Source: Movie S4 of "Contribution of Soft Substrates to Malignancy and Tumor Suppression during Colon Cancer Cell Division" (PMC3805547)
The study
The authors collect mitotic human SW480 colorectal adenocarcinoma cells by mechanical shake-off, replate them on glass or on polyelectrolyte multilayer films with apparent elastic moduli of about 0, 20 or 50 kPa, and follow them by live-cell imaging to ask how substrate stiffness affects cell division.

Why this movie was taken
It is the glass (stiff substrate) condition, the reference for the companion movies on the softer films. Cells were incubated with a Hoechst DNA dye for 20 min before shake-off and imaged at 37°C, 5% CO2 with a 40x objective. Two panels show the same field; the paper does not label them, but from its methods and the frames, the left is phase contrast and the right is Hoechst fluorescence (DNA, shown in white). Images were taken every 5 min; the printed clock runs from 00:00 to 02:25 h. No scale bar is visible in the frames shown.

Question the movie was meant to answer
What happens to the cell and its DNA over about two and a half hours after a mitotic cell is replated on glass?

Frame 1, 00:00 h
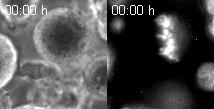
The rounded SW480 cell is in mitosis, at or close to metaphase. Its condensed chromosomes, stained with Hoechst, form a bar across a nearly spherical cell body, with no smooth nuclear outline like that of the neighbouring interphase-like nucleus. The plate's edge is ragged, with short chromatin projections on one side, so some chromosome arms stick out or a few chromosomes are not yet fully aligned. The fainter haze on the other side is probably chromatin out of focus, as in a tilted plate.

In a normal division, spindle microtubules attach to sister kinetochores and pull them toward opposite poles, while the spindle checkpoint holds back anaphase until all are attached. APC/C then triggers cohesin cleavage, the sisters separate, and an actomyosin ring pinches the cell in two. Rounding comes from cortical tension and osmotic pressure as focal adhesions are dismantled; in other cells, retraction fibres and residual integrin contacts still help orient the spindle, and daughters pull on the substrate as they respread.

Shake-off exploits that weak attachment, so this cell must re-engage a new surface mid-division. The experiment asks whether stiff glass supports faithful segregation, cytokinesis and respreading. At this point sisters have not separated and no furrow is visible.

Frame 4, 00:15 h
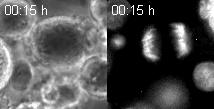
The cell has entered anaphase: it has split its sister chromatids into two sets and pulled them apart. By 00:10 the ragged plate had tightened into a straighter, smoother bar, probably as the last chromosomes aligned and quieted the spindle checkpoint, though a small change in tilt or focus could contribute. Separation then fell entirely between 00:10 and 00:15, as expected if APC/C-activated separase cuts cohesin almost synchronously.

The two Hoechst-stained sets are similar in length and nearly parallel, and some of their ends bend back toward the midzone, as when kinetochores lead and long arms trail. The gap holds no visible lagging chromosome or bridge, though an ultrafine one would escape this dye and resolution.

The cell body has lengthened along the division axis, consistent with anaphase B, in which midzone sliding and cortical pulling drive the poles apart. No clear furrow is visible yet. Shake-off and replating have not blocked anaphase on glass.

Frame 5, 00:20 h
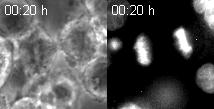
The cell is now in cytokinesis: within one 5-min interval its cortex has gone from no clear furrow to a deep, two-sided constriction, leaving two rounded daughter lobes joined by a narrow neck between the chromosome sets. Fast ingression here fits a contractile ring built by RhoA, which the spindle midzone activates through centralspindlin and Ect2, driving formin-made actin and myosin II. Whether grip on the glass helps pull the lobes apart cannot be told from these frames.

The sister sets have moved about a quarter farther apart, consistent with continued anaphase B plus the daughters themselves shifting. Each set has also become a shorter, brighter Hoechst bar, with its trailing arms drawn in. Arm shortening in anaphase would do this and would help clear the cleavage plane. Whether the chromatin also packs more densely is less certain: light microscopy of other cells put maximal compaction in late anaphase, but electron microscopy of RPE1 cells found total chromosome volume already rising by then (PMC11346515), and better focus may add to the brightness. No chromatin is visible in the neck, so nothing obvious obstructs closure. Abscission cannot be judged yet.

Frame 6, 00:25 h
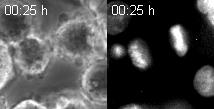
The cell has moved from pulling its chromosomes apart to closing off two daughters, and is probably entering telophase. The sister sets are only marginally farther apart than at 00:20, so most of anaphase B elongation appears to be over. Both daughter bodies are now distinct and rounded, especially the one with the broader chromosome set. They still abut at a narrow junction, where the ring has probably compacted the midzone microtubules toward a midbody, though neither midbody nor abscission is resolved.

One Hoechst-stained set has become a broader, dimmer, mottled oval, while its sister remains a dense bar with a smoother outline. Early decompaction would fit: falling Cdk1 activity and PP1/PP2A phosphatases reverse mitotic phosphorylation, letting chromatin loosen and envelope membranes assemble around it. But sisters usually exit mitosis nearly together, so tilt or focus could explain much of this difference. Neither daughter has clearly begun respreading on the glass.

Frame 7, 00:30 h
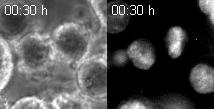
Both daughters are now in telophase, with their chromatin loosening. The set that was still a dense bar at 00:25 has become wider, dimmer and mottled, while its sister has swollen into a nearly round mass. The neighbouring interphase nucleus has not dimmed, so bleaching alone does not explain this. The earlier asymmetry now looks more like a difference in timing or viewing angle than a failed exit in one daughter. A dimmer patch within the rounder set suggests its chromatin disc is seen partly face-on. Envelope reassembly and nuclear import probably accompany the expansion, but are not visible here.

The chromatin masses have also moved about a tenth closer together, so spindle elongation no longer separates them. Both daughter bodies are rounded and closely apposed; relaxing cortical tension or a shortening intercellular bridge could draw them together. An adjacent cell shifted the same way, however, so crowding may contribute. Abscission remains unresolved, and neither daughter has clearly respread.

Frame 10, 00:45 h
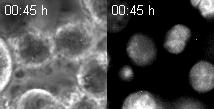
Both daughters are rebuilding interphase-like nuclei, and chromatin decondensation is the main visible process. The daughter with the former dense bar shows it best: its chromatin has widened into a plump, two-lobed oval, about a quarter larger in area and nearly a fifth dimmer in Hoechst, while the adjacent interphase nucleus dims only slightly. Fixed DNA spread over more area is what decompaction predicts. The sister set has become a smooth, nearly round nucleus, dimmer and more even, but it has also lost total signal, so part of its dimming is probably a change in focus. The smooth outlines fit a resealed envelope, with nuclear import probably driving the swelling. The shallow cleft may be a fold kept from the curved chromatin disc; there is one mass, not two nuclei.

The nuclei stay about equally far apart, so the approach seen by 00:30 has stopped. The daughters remain rounded and touching, without clear respreading; abscission is unresolved.

A small Hoechst-positive body sharpens, then travels around the rounder nucleus and ends outside the daughter's margin. A similar body can be followed beside the cell in every frame since before anaphase, so it is more likely an apoptotic fragment or loose DNA than a micronucleus from this division.

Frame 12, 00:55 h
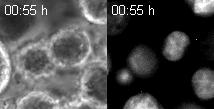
The daughters continue their slow return to interphase. The nucleus with the sharper outline has grown by nearly another tenth in area with its total Hoechst signal almost unchanged, and its cleft is slightly shallower, consistent with continued decompaction and a fold being smoothed as the new nucleus fills out. Its slight dimming adds little, because the adjacent interphase nucleus dims about as much over the same ten minutes. The rounder nucleus has also dimmed, but its edge has blurred and its total signal has dropped, as defocus would do, so it is not evidence of further decondensation.

The two daughters shift together and pivot slightly, while their nuclei keep about the same spacing. An uncut intercellular bridge or cell-cell adhesion could hold them together; neither is resolved. Both remain rounded, so respreading on glass is still not evident.

The small Hoechst-positive body moves away from the rounder nucleus, then ends beside it again. It matches a small, separate round object in phase contrast, strengthening the case for an extracellular apoptotic fragment over a micronucleus.

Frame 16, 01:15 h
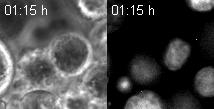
The daughters continue into early interphase, with the sharper nucleus still filling out. It has gained nearly another tenth in area since 00:55, dims more than the adjacent interphase nucleus does, and has lost most of its cleft to become a smoother oval. This supports the cleft having been a fold in one chromatin mass, probably smoothed out as chromatin loosened and lamins rebuilt beneath the envelope. Its sister remains dim and blurred, so its further decondensation cannot be judged.

The daughters' surfaces now differ. The one with the sharper nucleus stays round, but its bright phase-contrast rim persists mainly where it faces neighbouring cells and has faded on its free side, while blurred dark patches lie just beyond that free margin. The other's outline is uneven and granular. Early adhesion and flattening could cause these changes, but blebbing, halos from crowded neighbours or a different height would look similar, and no lamella is clear.

The pair shifts together, with nuclear spacing almost unchanged, so the daughters probably remain attached; abscission is unresolved. The small Hoechst-positive body vanishes at 01:00 and returns separately by 01:05, again favouring loose extracellular debris.

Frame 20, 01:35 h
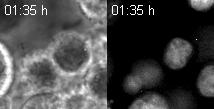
The sharper nucleus finishes most of its expansion: it gains nearly a tenth more area by 01:25, then holds that size at steady Hoechst brightness to 01:35, so the visible part of decondensation and nuclear growth is levelling off. It keeps one continuous, finely mottled chromatin mass and becomes broader and less elongated. A shallow indentation comes and goes, so the cleft has not smoothed out permanently; cytoskeletal forces or slow rotation of a still-soft nucleus could explain this. Its sister stays dim and blurred, probably at another height.

The pair pivots by about ten degrees with the nuclei at the same spacing, so the daughters probably remain linked by a bridge or adhesion; abscission is unresolved. The bright phase-contrast rim of the daughter with the sharper nucleus stays weak on its free side and strong where it faces neighbouring cells. Dark patches beyond the free margin change shape between time points, ending as a short streak at 01:35. Surface activity or out-of-focus material could produce them, and respreading on glass remains unproven.

The small Hoechst-positive body wanders beside the blurred nucleus, sharpening at 01:25 and then spreading into a dim disc. It is probably moving in depth, as loosely held debris would, rather than decondensing.

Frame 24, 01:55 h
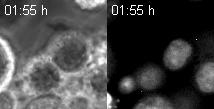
Both daughters remain in early interphase. The sharper Hoechst-stained nucleus has stopped growing: its area stays level from 01:35 to 01:55, and its outline ranges from slightly indented to a smooth oval, as a deformable or turning nucleus would. Its sister's edge is slightly better defined at 01:55, probably from a change in height. The nuclei stay close and at much the same spacing; abscission remains unresolved.

The clearest activity is at the surface of the daughter with the sharper nucleus. Its phase-contrast rim, already weak on the free side, softens modestly where it faces neighbouring cells by 01:50–01:55 but does not disappear there. Beyond the free margin, a curved dark patch at 01:45 and a dark streak with a faint arc at 01:55 run roughly parallel to the cell edge. A thin ruffling protrusion that tests the glass would fit, but blebs, a flat neighbouring cell or out-of-focus material could look similar, so spreading is only suggested.

The small Hoechst-positive body separates, overlaps the blurred nucleus at 01:50, then separates again, further supporting loose debris. By 01:55 a very bright chromatin mass with small satellite fragments, resembling an apoptotic nucleus, also lies nearby, so such fragments do occur in this field.

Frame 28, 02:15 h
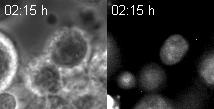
Both daughters remain in early interphase, with no further change in chromatin that Hoechst can show: the sharper nucleus keeps its size and fine mottling, and only a shallow indentation comes and goes. The pair pivots by roughly another ten degrees, yet the nuclei keep the same spacing, so a bridge or cell-cell adhesion probably still holds the daughters together; abscission remains unresolved.

The surface of the daughter with the sharper nucleus is more active. Its phase-contrast rim is well defined again from 02:00 where it faces its sister and neighbours, so the slight softening by 01:55 was not progressive flattening. The free side stays weakly rimmed. There, at 02:05 and 02:10, a faint arc bows out around a row of dark, rounded patches and runs parallel to the cell edge, more distinct than the patches seen earlier. By 02:15 the arc is gone and dark spots lie apart from the cell. Because the arc follows the cell outline, a thin, short-lived protrusion or blebs testing the glass fit best, but a flat neighbour's edge or drifting out-of-focus debris would look similar. No stable lamella forms.

The Hoechst-positive body again repeatedly overlaps and separates from the blurred nucleus, as loose debris would.

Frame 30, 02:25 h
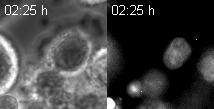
Both daughters end the movie in early interphase, still rounded and side by side. The sharper nucleus stays a single, finely mottled Hoechst-stained oval, and its sister remains blurred. Since 00:35 the pair has turned by about 40 degrees while nuclear spacing only fluctuated, so a bridge or cell-cell adhesion probably still links them; abscission was never resolved. The daughter with the sharper nucleus is about three-quarters as wide as the mother was, no more than expected of a sphere of half the volume, so it has not visibly flattened.

By 02:25 a thin arc enclosing a dark patch lies just outside that daughter's free side. Its return favours a bleb or brief thin protrusion, though out-of-focus material could look similar. The other daughter's border becomes more granular, which could be surface activity or a change in height.

The small Hoechst-positive body brightens, then touches the blurred nucleus again, as loose debris would.

Overall, this cell on glass segregated its DNA into two sets without a visible bridge or laggard, furrowed and rebuilt two nuclei. Stable respreading was not shown within about two hours of anaphase, and one cell cannot establish stiffness as the cause of success.

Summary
A dividing cell aligns its chromosomes, splits and pulls the sisters apart, pinches its cytoplasm in two and rebuilds two nuclei. This SW480 cell began rounded, with a ragged Hoechst-stained plate at or near metaphase (00:00) that tightened by 00:10. Sisters separated between 00:10 and 00:15, as expected when APC/C activates separase, which cuts cohesin. By 00:20 a deep furrow had formed, probably driven by a RhoA-directed actomyosin ring, and the chromosome sets had moved about a quarter farther apart as compact bars. Two rounded daughters were distinct by 00:25. Chromatin loosened through 00:30–00:45 into interphase-like nuclei, consistent with falling Cdk1 activity, envelope reassembly and nuclear import, none of which is directly visible. The nucleus that stayed in focus grew by about another quarter in area until 01:25, then held its size; its cleft mostly smoothed by 01:15, although shallow indentations recurred. To 02:25 the daughters stayed side by side and rounded, turning as a pair by about 40 degrees from 00:35. Dark patches and, from 01:55, faint arcs at one free margin suggested blebs or brief thin protrusions, but no stable lamella formed.

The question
The movie answers this partly. It is clear for the DNA: on glass, one metaphase-like plate (00:00) became two separate sets (00:15) and then two single nuclei (00:45–02:25), without a visible bridge or lagging chromosome at 5-min sampling. Companion movies from the same study, on E50 and E20 films, do show chromatin strands between separating sets, so this kind of imaging can reveal them, though not ultrafine ones. It is also clear that the cell furrowed (00:20) into two daughter bodies (00:25). It does not show whether abscission finished, whether chromosome number was exact, or whether the daughters firmly adhered: both still looked rounded at 02:25, and the dimmer nucleus was blurred. One cell cannot show that stiffness caused this outcome.

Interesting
1. The daughters stayed rounded and moved as a pair for about two hours after furrowing. Delayed adhesion after shake-off, crowding or an uncut bridge could explain this. Rounded, paired daughters also appear in companion E50 and E20 movies, so the posture is not special to glass. Two hours may be too short to judge separation: replated human dermal fibroblasts took up to 3 h on a stiff gel, and on a soft one some daughters fused after forming a midbody (PMC4571092). The pairing is clear; its cause is not. Imaging paxillin, actin, tubulin and CEP55, at varied cell density, would test it.

2. The sister chromatin sets differed at 00:25, and one nucleus stayed brighter and clefted at 00:55. This could mean unequal decondensation or nuclear assembly, but the dimmer nucleus lost much of its total Hoechst signal as it blurred while its sister lost far less, which points to focus and height for the later difference. My confidence in a real asymmetry is low. Z-stacks of H2B, lamin and a nuclear-import reporter would separate them.

3. A small Hoechst-positive body lay outside the mother cell at 00:00 and can be followed beside the same daughter through almost every frame, vanishing only at 01:00. It therefore predates anaphase and is probably an apoptotic fragment stuck to or resting near that daughter; a fragmented, very bright chromatin mass appears nearby late in the movie. I am fairly confident it is not a micronucleus from this division. Annexin V, a membrane marker and z-stacks would show its identity and whether it is engulfed.

